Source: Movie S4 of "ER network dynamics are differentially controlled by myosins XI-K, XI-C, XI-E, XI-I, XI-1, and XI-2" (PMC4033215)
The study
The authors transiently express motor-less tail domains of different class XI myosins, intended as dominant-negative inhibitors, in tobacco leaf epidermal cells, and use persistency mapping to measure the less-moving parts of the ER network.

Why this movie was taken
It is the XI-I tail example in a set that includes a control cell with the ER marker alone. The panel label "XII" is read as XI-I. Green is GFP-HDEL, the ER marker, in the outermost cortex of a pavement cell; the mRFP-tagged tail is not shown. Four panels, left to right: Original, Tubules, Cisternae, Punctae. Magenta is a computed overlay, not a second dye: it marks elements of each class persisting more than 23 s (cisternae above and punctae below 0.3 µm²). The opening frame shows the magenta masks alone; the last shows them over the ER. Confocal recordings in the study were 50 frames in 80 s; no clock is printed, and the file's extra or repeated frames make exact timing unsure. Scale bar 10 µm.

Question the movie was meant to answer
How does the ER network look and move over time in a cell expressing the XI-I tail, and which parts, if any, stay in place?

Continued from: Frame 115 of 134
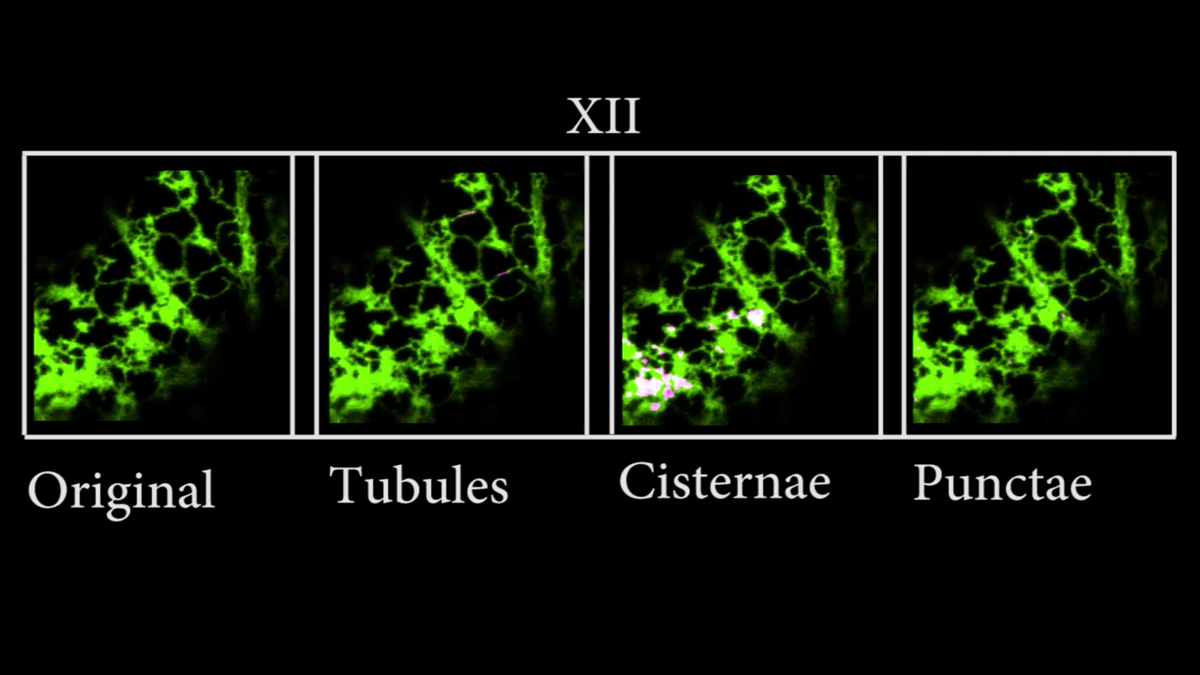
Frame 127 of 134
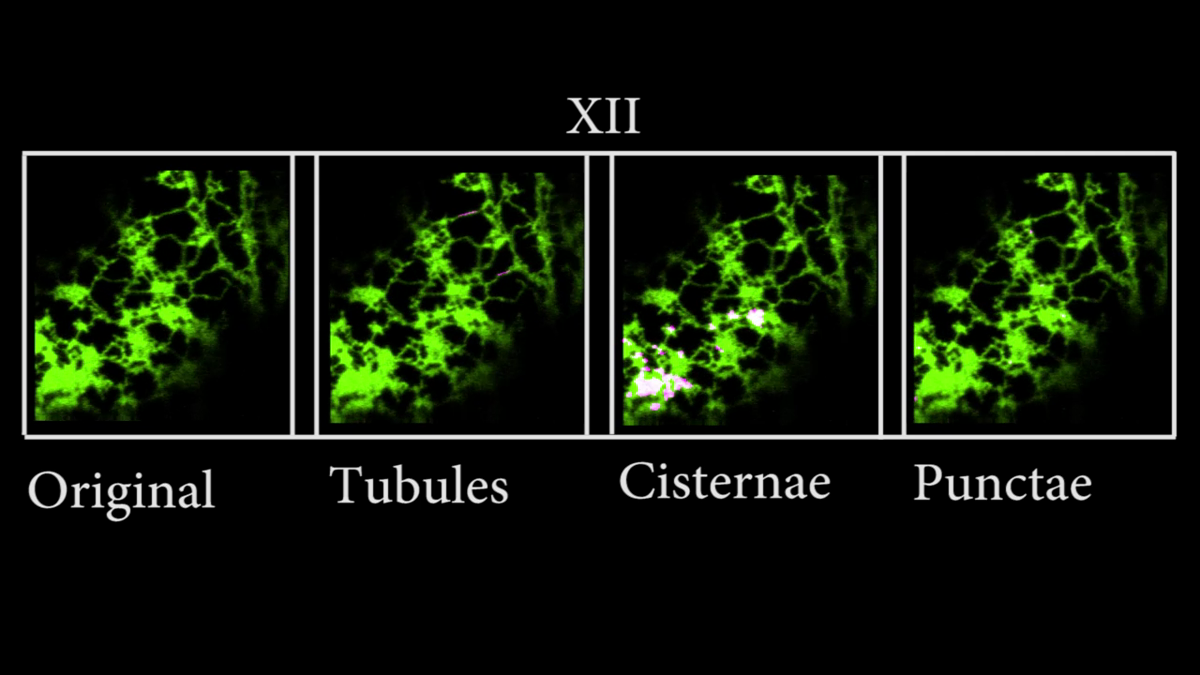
The cortical ER sends out new tubules and zips one onto a neighbour. A free-ended tubule appears beside the inner arm's own and, one image later, has crossed about 3 µm to the edge of the small triangular sheet. It thickens, then merges with the arm's own tubule into a single trunk, leaving a small ring at its upper end. It either grew by its tip or peeled off the arm; sliding followed by lateral fusion probably explains the merging. Meanwhile a second tubule grows out of the triangular sheet's other side, about 2 µm in one image, and curves into a neighbour to close a new loop. A third crosses the polygon beside the slanting strand. Growth this fast suggests motor pulling, so some transport probably persists. The outer arm's straight cable loosens and dims, though focus may contribute.

The slanting strand between mesh and central band reopens into perforated ER around a compact patch, while the band and the rounded sheet below keep about the same coverage.

The persistent punctum in the mesh near the bridging tubule and those in the band still hold ER. Both persistent tubule segments remain, and both large persistent cisternae stay filled.

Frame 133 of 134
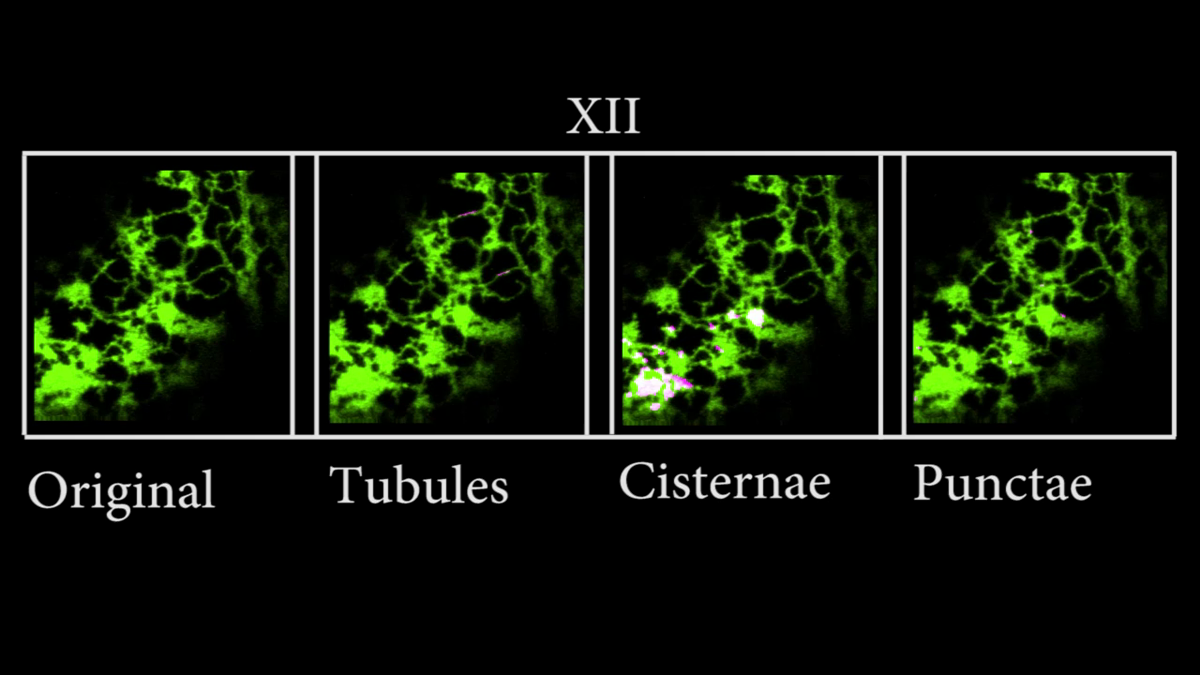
The cortical ER makes and breaks contact between the inner arm's lower tubule and the small triangular sheet. The contact first broadens as the sheet spreads onto the tubule. The tubule then swings toward the outer arm, still tied to the sheet by a short tubule, while the sheet shrinks around a small gap. Pulling by residual myosin or membrane tension could separate them. The trunk formed by the zipped tubules above stays single, with its ring, so that joining is more durable, as lateral fusion would predict.

Above the central band, the sheet at the foot of the slanting strand opens into small loops and then narrows. The band itself loses sheet at its edges, as ER gathers into a compact patch at the second persistent cisterna and hazy ER spreads beyond it. Membrane has probably flowed in, though focus may contribute to the haze. The cisterna stays filled while its surroundings erode, and the persistent punctum at the band's edge is left half empty.

The largest cisterna stays filled and both persistent tubule segments remain. In this cell, sheet cores, two short tubule stretches and most persistent punctae hold while the rest keeps remodelling; whether the tail enlarged that held fraction needs the control.

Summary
The cortical ER of this tobacco pavement cell is one connected network of tubules and perforated sheets. In plant cells generally, actin and class XI myosins remodel it around fixed nodes (PMC7094074). Frames 1 to 31 hold one image; after that each new image lasts two frames, about 1.6 s if the recording took 80 s.

By frame 37 small mesh polygons were closing. ER at the thick strand's foot condensed by frame 45, dipped by 53, peaked by 67 as a wave moved along the inner arm, and was largely gone by 81. By frame 99 a second swelling had moved down the inner arm and stopped at its branch point. Sheet and tubular ER interconverted in and below the central band. Between frames 105 and 127 several tubules grew out from free ends, at about 2 to 3 µm per image, and two zipped into one trunk.

ER stayed within the persistent cisternae and along both persistent tubule segments. Residual motors, membrane tension and cytoplasmic flow are possible drivers; local anchors are probable holds.

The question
The movie answers this partly. In the tail-expressing cell the ER stays connected, with mixed sheets and tubules, and keeps moving. The masks mark 13 cisternal patches (about 32 µm² in all, the largest 18 µm²), two short tubule segments and six punctae. Both large cisternae stay filled throughout, and nearly all the smaller patches and punctae keep most of their ER. Movie S1, the control cell, has one persistent cisternal patch (0.8 µm²), five tubule segments and six punctae. Its ER also changes faster: image correlation after ten images is 0.58, against 0.80 here, and 0.71 even in this cell's open mesh. The XI-K tail cell (Movie S7) is almost still, at 0.98. The XI-I cell is therefore slower and holds more sheet than that control but is far from frozen. With one cell of each, and more sheet here from the start, the cause cannot be assigned to the tail; replicate cells and tail levels are needed.

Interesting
First, GFP-HDEL moves along the inner arm in waves (frames 59 to 65 and 81 to 99) and collects at a branch point. The first moves about 1 to 1.5 µm/s, near known bulk ER flow. I am fairly sure of the order, less of whether membrane or lumen moves. Photoactivation with membrane and luminal markers would test it.

Second, the bridging tubule bows and straightens mainly at its strand end while its persistent middle stays on nearly the same line, within about 0.3 µm. The nearest persistent punctum is about 1.6 µm from its mesh end, so it is not clearly the attachment. I am moderately sure of the holding and unsure of the anchor. Co-imaging VAP27 or SYT1, then cutting the tubule with a laser, would test it.

Third, sheet retreats from a small persistent cisterna by frame 59, leaving a star-shaped island on fine tubules that remains to the end. This suggests the hold belongs to the site rather than to the surrounding sheet. I am fairly sure of the event. Photobleaching a membrane marker would show whether its membrane is exchanged; actin disruption would test motor dependence.

